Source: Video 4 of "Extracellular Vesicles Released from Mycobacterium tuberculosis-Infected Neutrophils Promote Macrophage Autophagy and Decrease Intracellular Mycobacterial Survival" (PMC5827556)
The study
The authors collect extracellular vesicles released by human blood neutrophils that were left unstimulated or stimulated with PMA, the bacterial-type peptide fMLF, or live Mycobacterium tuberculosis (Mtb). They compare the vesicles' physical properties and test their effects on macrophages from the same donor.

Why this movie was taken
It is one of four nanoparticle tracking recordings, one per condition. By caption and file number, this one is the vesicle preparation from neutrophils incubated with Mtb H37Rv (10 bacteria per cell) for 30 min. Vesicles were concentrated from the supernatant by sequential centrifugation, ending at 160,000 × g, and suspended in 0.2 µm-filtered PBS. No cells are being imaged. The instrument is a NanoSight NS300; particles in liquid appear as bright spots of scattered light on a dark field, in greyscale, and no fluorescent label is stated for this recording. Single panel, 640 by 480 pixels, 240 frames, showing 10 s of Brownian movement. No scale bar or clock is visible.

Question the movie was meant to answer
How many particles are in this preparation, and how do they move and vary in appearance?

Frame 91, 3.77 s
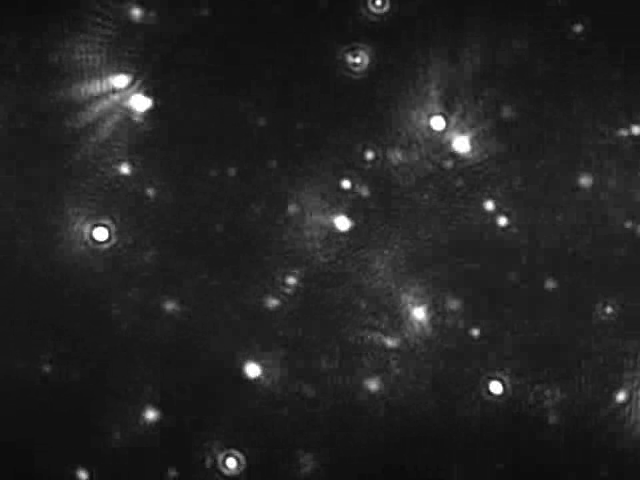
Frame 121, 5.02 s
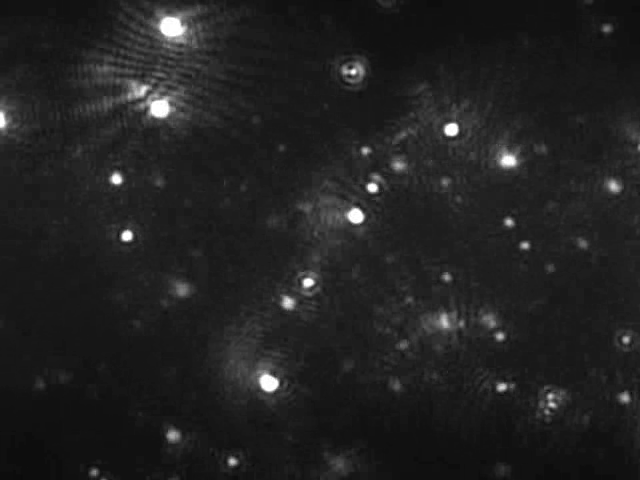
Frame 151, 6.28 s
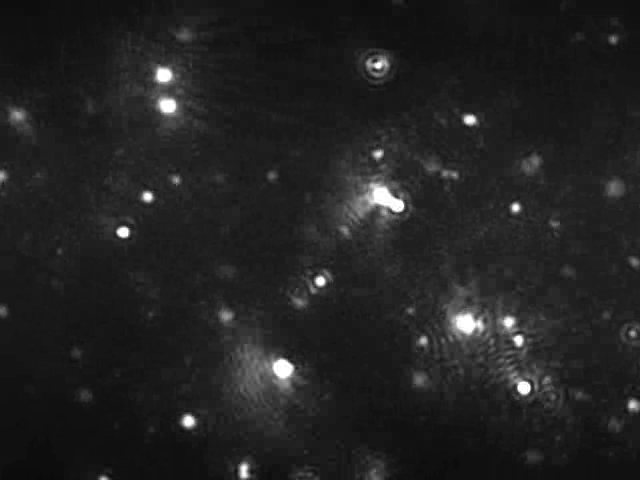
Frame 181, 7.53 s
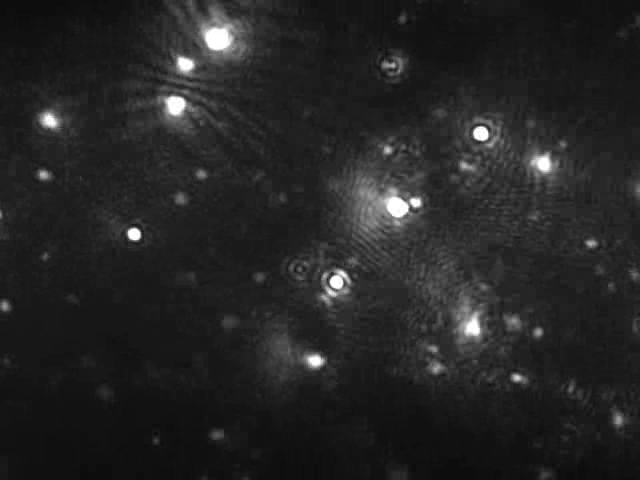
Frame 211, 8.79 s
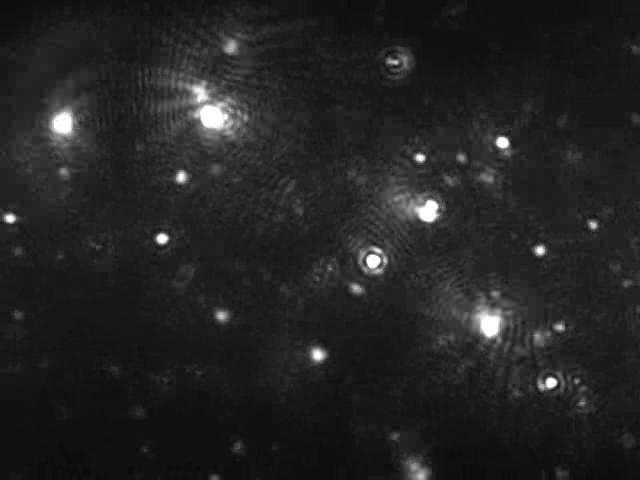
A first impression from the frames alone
A blinking ringed scatterer seems to stay in one place while the flow carries its neighbours past. The notes treat the ringed flares above centre as separate events. Across the contact sheets they recur at almost the same place. I read about 1% of the field's width of net displacement from 3.39 to 10.00 s, where the measured drift of about 2% per second would give about 13%. From about 7 s its vertical position is also tight. Its core changes while it stays put: compact at 5.10 s, two stacked lobes at 8.54 s, a horizontal bar at 10.00 s. A ringed spot at 0.00 to 0.54 s and 2.85 to 2.93 s may be the same object, but then it did move early on. Inference: an out-of-focus particle or cluster near or tethered to a chamber wall, pivoting and blinking without advancing. If so, it would be counted repeatedly and would bias tracked sizes upward. Different particles flaring by chance in one place, or a Brownian excursion against the drift, remain possible.

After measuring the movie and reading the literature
One blinking particle stops while its neighbours drift on
In a film of vesicles in liquid, one blinking, out-of-focus particle drifts along for about four seconds and then jitters around one spot for nearly six seconds while other particles flow past it; whether something is holding it could not be tested.

The recording shows light scattered by particles suspended in buffer, drifting slowly to the right while they jiggle. The first reader noticed a ringed, blinking particle above centre that seemed to stay put. Tracking confirms this for one particle in one of the four movies.

Over the first 105 frames the object moves from about x = 366 to 400, close to the common drift. From there to frame 240 it advances only 2 pixels per 100 frames and scatters about 3.4 pixels in each direction. The field average is 44 pixels per 100 frames, and seven neighbour tracks move 38 to 64. Among 82 spot-track fragments, one stayed within 3.5 pixels in both axes for 70 frames: this object's core. Among five large-ringed tracks that could be scored over 100 frames, it was again the tightest, at 2.9 pixels, against 5.2 to 18.0. No track in the other three movies met the 70-frame limit, though the closest came to 3.7 and Video 2 was hard to track.

Why it stopped is not settled. A real tether should confine the particle, but the data barely prefer confinement over slow, free diffusion without drift. Its diffusion also did not fall when it stalled. What the data do disfavour is free diffusion with the local drift, with a joint probability of at most 6×10⁻⁴. Allowing for the choice of particle and time, up to about 0.3 such events might be expected at the slowest drift, so chance is not excluded; another ringed particle stalled for 75 frames and then moved on.

Loose attachment to a surface is my preferred reading, at about even odds. A layer of still fluid is the main alternative, although the other densely tracked ringed particles keep drifting. The centre alternates between a point, two lobes and a bar, which suggests an irregular turning object; a second particle crossing it explains some of those shapes. Pivoting, wall contact and vesicle identity are untested, as is continuity across dim gaps.

The source paper uses these videos for concentration only; the passages read do not discuss stalled particles or blinking. Its size plot and micrographs show large and clumped material in this preparation. The nearest opened papers cover convection-related sizing errors in this method and vesicles deliberately tethered under flow.

The event is real but modest, and probably belongs to the instrument rather than to neutrophil biology. I did not test whether it affects counting or sizing.

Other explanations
1. A slow particle that wandered into a stagnant layer (near-wall no-slip fluid or the depth where convection reverses), not attached. About 33%. For: driftless slow diffusion fits the spread; no drop in D; drift varies among tracks. Against: it drifted normally earlier with much the same outer ring, and the other densely tracked large-ring objects drift at 28-61 px/100 frames, though ring size is only a rough guide to depth.

2. A lucky Brownian excursion against the flow. About 12%. For: the steady ringed particle stalled for ~75 frames (50-125), then moved on; 2 of 25 tracks had an 80-frame window with ≤5 px x advance, and 1 of 13 at 100 frames. Chance is at most 0.0035 per particle for any 135-frame window at drift 0.3, so up to ~0.3 expected over ~80 tracks; at the field-mean drift none in 2,000 per D value. Against: both axes stay tight.

3. Different particles flaring in one place. About 4%. Against: similar outer rings and a near-continuous core at frames 199-240. Identity across 124-153 is weaker.

4. Fixed optical feature, dust or repeated frames. About 1%. Against: it moved ~34 px earlier, jitters and changes shape; no duplicate frames.

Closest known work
Nearest opened: PMC8478152 (passages), laser-induced convection in NTA shortens particle residence and biases sizes; in-plane drift is subtracted. Same: chamber transport affects NTA sizing. Differs: no single stalled particle in the passages read.

PMC8517973 (opened, passages): synthetic and extracellular vesicles deliberately tethered to a lipid bilayer and tracked under shear flow. Same: surface-bound vesicles under flow. Differs: designed mobile tethers, TIRF.

PMC11477862 (opened, passages): review of EV NTA; scatter mode cannot tell vesicles from aggregates. No stalled particle in the passages read.

PMC6354740 (search abstract only; not opened): rocking diffusion of bound rods on lipid membranes in dark field.

What is left as new is only the individual event: one particle in one NTA movie that stops in a moving field.

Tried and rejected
Radial-profile ring fitting: captured by a passing compact particle at frames ~154-177; 99th-percentile null score 0.62 exceeded the median target score 0.53.

Viterbi path: smooths through dim gaps, so not used for diffusion.

Ring radius as a depth clock: inconclusive; the target's outer ring stays at 13-16 px, while the steady particle's pattern changes late in the movie.

Confined versus free driftless diffusion: undecided, ~1 log unit per axis.

MSD plateau: apparent, but rests on 36 frames with overlapping pairs; the steady, drifting particle's y displacement also levels off, so a plateau alone is not diagnostic.

Large-ring search: many of the 19 linked tracks are sparse (15-20 detections) and the linker assumes forward drift, so only the dense tracks are informative.

The first cross-movie run failed at Video 2 and was redone. Core orientation was judged by eye only.

